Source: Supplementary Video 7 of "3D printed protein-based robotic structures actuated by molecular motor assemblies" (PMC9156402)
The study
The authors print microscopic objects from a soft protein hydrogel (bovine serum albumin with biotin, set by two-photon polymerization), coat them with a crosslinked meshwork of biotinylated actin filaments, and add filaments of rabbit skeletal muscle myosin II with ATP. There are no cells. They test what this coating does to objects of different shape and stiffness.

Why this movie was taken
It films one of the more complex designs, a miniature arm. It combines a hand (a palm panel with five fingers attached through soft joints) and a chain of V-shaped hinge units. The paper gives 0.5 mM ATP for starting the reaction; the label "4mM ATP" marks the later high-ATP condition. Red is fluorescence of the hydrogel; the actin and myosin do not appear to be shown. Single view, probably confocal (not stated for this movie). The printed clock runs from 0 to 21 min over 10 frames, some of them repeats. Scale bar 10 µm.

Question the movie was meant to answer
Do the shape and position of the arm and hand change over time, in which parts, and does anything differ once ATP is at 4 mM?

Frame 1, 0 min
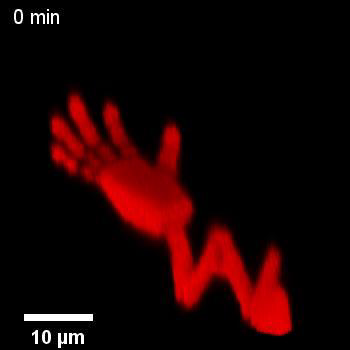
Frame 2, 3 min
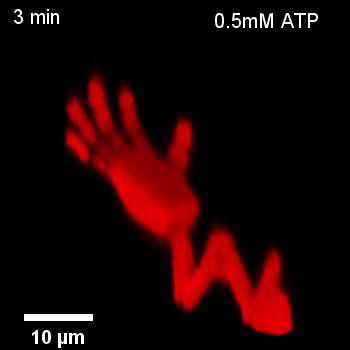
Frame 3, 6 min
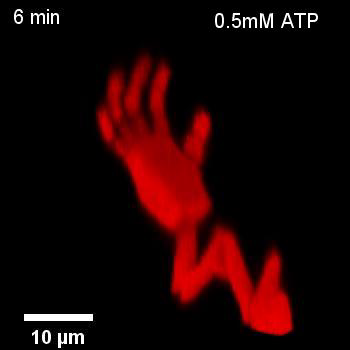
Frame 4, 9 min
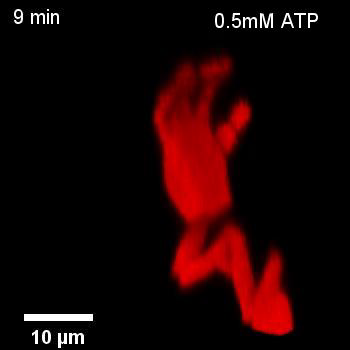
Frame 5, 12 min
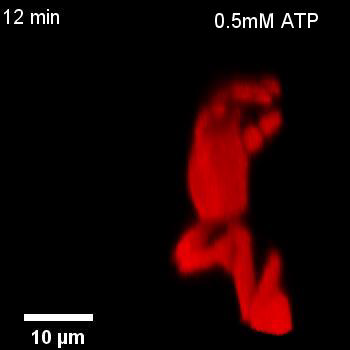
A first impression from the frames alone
The middle bend opens while the bends on either side close, so the chain curls one way instead of pleating. The earlier notes describe closing bends only. In the frames, the tip of the wrist-side V moves away from the foot of the next descending limb, from roughly 9-10 µm at 0 min to about 13 µm at 15 min, although the limbs keep roughly their length. The angle under the apex therefore widens from about 45° to about 65° (rough readings from the contact sheets). Over the same period the wrist-side V narrows and the descending limb leans toward the spike on the block. All three changes turn the arm in the same direction, toward the thumb side. A uniform contractile coat would be expected to close every V. Possible causes are compliant gel on alternating faces by design, a deeper-lying apex, larger moments at neighbouring hinges prying the apex open, or out-of-plane twist changing the projected angle.

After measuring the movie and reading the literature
Braced middle bend looks wider as arm curls
As the motor-coated miniature arm curls up, its middle bend, which was built with a brace so that it should not fold, looks about 30 degrees wider in the picture, but the slanted view alone could produce much or all of this, so a real opening is not shown.

The miniature arm hangs on a short chain of V-shaped units. The first reader noticed that the middle bend opens while its neighbours close. On screen this is correct in the one arm filmed. From 0 to 15-18 min the hinge tip moves from 8.5 to 12.7 µm away from the next foot, and the apex angle grows from 41 to 70°. A separate edge fit of the notch gives 59 to 96°. The base V closes from 41 to 26° while the spike on the block barely turns. The wrist V is seen to narrow but soon overlaps itself. Drift and repeated frames do not explain this.

Whether the bend truly opens is untested: no 3D stack is available, and the images are slanted 3D views.

Most of the surprise disappears once the design is known. The middle bend is not a hinge. The paper says the connections between V units were stabilized so that only the bottom joints fold. Its drawings show a crossbar and cap above and a 0.5 µm slit below. A chain that folds on one face must curl rather than pleat, and the authors show this in Fig. 4a,b and, for this arm, Fig. 4g.

Does the brace yield? With a fixed camera, planar motion and equal limbs, an apex opening from 54 to 69° fits the landmarks far better (0.6 px) than a rigid one (3.0 px), beyond simulated reading noise. The modelled opening is 16°, and 8° in the second arm. But the result depends on those assumptions. Unequal limbs cut the rigid misfit to 1.5 px, and a rigid 65° apex free to twist in 3D fits at 0.84 px. Only a rigid apex at the drawn 45° is poorly compatible (5.5 px), and the printed angle may differ from the drawing. Limb directions alone fit a rigid piece within 1-2°.

Other structures are mixed. The second arm widens by 14° by landmarks but 6° by limb fits. In the zigzag, two of three apices widen and one does not. The six-unit star has spikes about 60° apart by eye, wider than the drawn 45°.

Best reading: a designed one-way curl, with widening produced largely by viewing angle and perhaps by elastic give or limb bending, a regime the paper describes for single V units. I put real opening at about even odds; its cause is untested. This is ordinary compliance of a soft gel, of interest to designers rather than new biology.

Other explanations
1) Projection only, rigid braced A turning obliquely, possibly with twist: about 45%. For: limb angles fit to 1-2°; one limb foreshortens; a rigid 65° A with free 3D rotation fits at 0.84 px. Against: needs an apex about 20° wider than the 45° drawn; with fixed-camera planar motion it misses by 3.0 px, or 1.5 px with unequal limbs.
2) Limb bending rather than opening at the apex: not separable here and counted within 'real opening'. For: 'bending' regime of V units at high laser power (Extended Data Fig. 8b,c); zigzag limbs look curved.
3) Neighbouring joints prying the apex open versus the coat on the cap face pulling it open: cause untested; no actin channel in this movie. The second about 5%.
4) Drift, focus or repeated frames: excluded by fixed block and spike.

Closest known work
PMC9156402 (source, passages and figures opened): same one-way coiling from selectively soft bottom joints; differs in treating top connections as stabilized and not measuring them. This is the nearest paper. PMC11727244 (passages opened): two-photon-printed micro-hinges with hydrogel muscle and a pseudo-rigid-body model; same engineered compliant folding, different actuation, no braced actomyosin zigzag. PMC6018151 (search abstract only): buckling of contractile actomyosin sheets, no hinges. PMC12564213 (search abstract only): review of actomyosin devices. Left as new: only the measured on-screen widening of the braced bend and the unproven possibility that it yields.

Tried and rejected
- Centre-line fits failed on the short wrist-side limb in most main-movie frames and on most zigzag limbs; replaced by notch-edge fits and hand-read landmarks.
- Zigzag frame-3 a1 edge was mis-seated (44°); not used.
- Angle-only rigid test accepts any apex from 45 to 90°, so it cannot decide.
- Common-tilt rigid fit to the zigzag leaves 5.5° scatter (7.1° without tilt), inconclusive.
- My earlier view that a rigid A is disfavoured was too strong: relaxing equal limbs (1.5 px) or planar motion (0.84 px at 65°) removes most or nearly all of the misfit.

